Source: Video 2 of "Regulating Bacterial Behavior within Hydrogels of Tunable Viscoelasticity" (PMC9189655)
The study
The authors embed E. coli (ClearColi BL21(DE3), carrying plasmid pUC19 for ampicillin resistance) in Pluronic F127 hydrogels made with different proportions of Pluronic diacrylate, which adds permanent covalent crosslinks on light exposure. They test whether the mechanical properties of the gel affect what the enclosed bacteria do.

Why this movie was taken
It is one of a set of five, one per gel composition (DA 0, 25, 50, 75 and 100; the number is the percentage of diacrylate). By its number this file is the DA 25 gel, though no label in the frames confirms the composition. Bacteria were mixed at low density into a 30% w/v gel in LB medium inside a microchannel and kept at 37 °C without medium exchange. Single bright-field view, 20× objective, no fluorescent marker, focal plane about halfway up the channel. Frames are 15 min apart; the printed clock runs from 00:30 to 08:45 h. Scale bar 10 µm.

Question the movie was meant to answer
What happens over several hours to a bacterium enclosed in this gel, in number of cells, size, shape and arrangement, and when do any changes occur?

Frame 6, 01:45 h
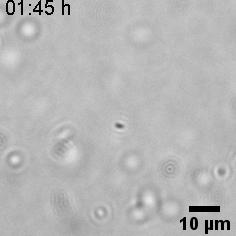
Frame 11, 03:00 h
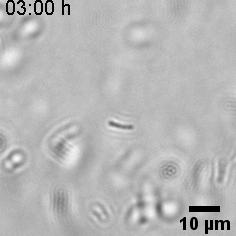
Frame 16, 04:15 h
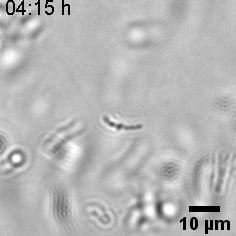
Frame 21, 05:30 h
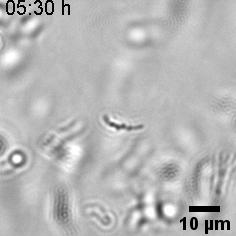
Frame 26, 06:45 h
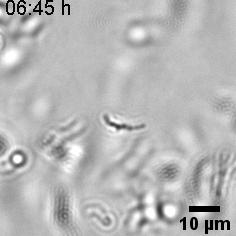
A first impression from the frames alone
The chain kinks most while elongation is failing, not during its fastest growth. Seen: the file is smooth and gently curved while it extends fastest, up to about 03:30. Beads and a dark node appear at 03:45, and a zigzag with several nodes develops by 04:45–05:00, when end-to-end length hardly changes. Simple growth-driven buckling would be expected to advance with elongation. Inference: either septa mature late and soften the chain into hinges that release stored compression, or growth continues but goes into folding because the tips are held. In the second case, the length curve exaggerates the brake. The two readings predict different total contour lengths.

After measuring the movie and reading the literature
Trapped bacterial chain folds as its lengthening stalls
In this one gel-trapped E. coli chain, the line of cells stays nearly smooth while it lengthens fastest and folds into a zigzag as its ends stall; for about half an hour its image keeps darkening, which suggests that new material goes into folds rather than length before growth itself slows.

The observation holds for the one in-focus chain. It stays nearly smooth to 03:30, shows a dark node in its middle at 03:45, and becomes a fixed zigzag over the next one to two hours. Its traced midline lengthens at 7.1 µm/h just before the kink, 3.0 just after, and below 1 from 04:30. The share of new contour taken up by folding rises from about 0.05 to 0.2-0.9, with noisy single intervals. Drift is negligible. Slight waviness does build during the fastest growth, and the kink begins while lengthening is halving rather than ended.

The cause is not tested: nothing here measures force, septa or 3D contour. The first reader's premise is also weak. Buckling is a threshold event; once a compressed chain gives way, growth can enter the fold and the tips need not advance. A kink that coincides with a stall is therefore compatible with growth-driven buckling (inference).

The reading that growth continues in folds gains partial support. For half an hour after the kink, contour speed falls 58% while total darkness, a rough proxy for material, rises at about 90% of its earlier absolute rate; then darkness slows too, so the later brake looks real. In DA 50, 75 and 100, all three founders kink and stall while darkness rises 1.4-1.6-fold in the next hour with little or no gain in extent.

Three results go against it. A second in-focus DA 50 cell bent and stalled with almost no further darkening. In DA 25, six of eight neighbour windows quieten at frames 13-14, together with the founder's kink, so a general slowdown may contribute. Darkness was not proportional to length before the kink. I also withdraw a shared growth stop across gels: half-rate times spread widely, and the paper's 3D volumes still rise after 6 h, in another format.

Hinges at division sites remain possible. Beads seem to precede the kink in DA 0, but septa are unresolved, and in double-strength medium the example DA 25 colony is longer and smooth.

Stall and kink fall within about two frames of each other in all six colonies examined, counting this chain. The paper already marks this chain's buckling between 03:30 and 03:45 (Fig. S5) and plots length and buckling start separately. Localised buckling of growing bacterial chains is known in other media. What is left is a modest timing detail, and a caution that in-plane length can under-report growth once folding starts.

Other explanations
1. A general slowdown (nutrients or oxygen) coinciding with the kink, perhaps causing the lengthening stall here (0.2). For: DA 25 neighbours quieten at frames 13-14 (6 of 8); 2x LB gives longer DA 25 colonies (Fig. S8); second DA 50 cell. Against: darkness in this founder falls later than contour speed; 3 of 3 stiff-gel founders kink while darkness still rises 1.4-1.6-fold per hour.
2. Late septa act as hinges that release stored compression (0.2 as main cause; may contribute). For: kinks are localised and beaded, and the 2x LB DA 25 example is longer and smooth at 4 h. Against: in DA 0, beads about 2.8 µm apart are suggested by frame 12, 45 min before its kink (1 chain). Septa cannot be resolved at 0.32 µm/px; not excluded.
3. Axial focus change or rotation of a smooth chain (0.05). Against: low lateral drift and similar kinks in other movies. Axial motion was not measured; some out-of-plane growth is likely, as the authors say.
Kinking in strict proportion to lengthening: not supported in projection, as fold share rises from about 0.05.

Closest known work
PMC9189655 (source, opened, passages and figures): same chain and kink onset; the link to lengthening rate was not found.
PMC13506060 (opened, passages): nearest independent case. E. coli chains in a nematic liquid crystal buckle locally past a critical length through growth-induced compression. Differs in medium; the passages read do not link buckling to a tip stall.
PMC6533293 (opened, passages): chaining B. subtilis buckles locally past a critical chain length; differs in species and in being a biofilm, not a covalent gel.
PMC12152833 (opened, passages): E. coli Nissle in this gel family, colony sphericity only; no kink timing in the passages read.
PMC4208374, PMC6510852 (search abstracts only): E. coli microcolonies under agarose, and theory of a growing rod on an elastic foundation.
Left as new: only the per-chain timing, that fold share rises as tip advance stalls.

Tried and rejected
Withdrawn after checking: a common growth stop at nearly the same clock time in all gels. Founder half-rate frames spread over 13-17 at one threshold (11-17 over three), DA 25 neighbours quieten at 13-14 but those in DA 50 and 75 mostly at 15-17, DA 0 neighbours were not tested, and published volumes rise after 6 h.
Neighbour windows: fall within frames 12-18 in 29 of 32 (DA 25 6/8, DA 50 8/8, DA 75 7/8, DA 100 8/8), but windows in one field are not independent and measure image change, not biomass.
Dropped: relative-threshold tracing; DA 0 contour after frame 21, where the chain splits under threshold and drifts; DA 100 founder after frame 19, where the mask merges with a neighbour; whole-field differences, too near noise; septum counts from intensity, unreliable.

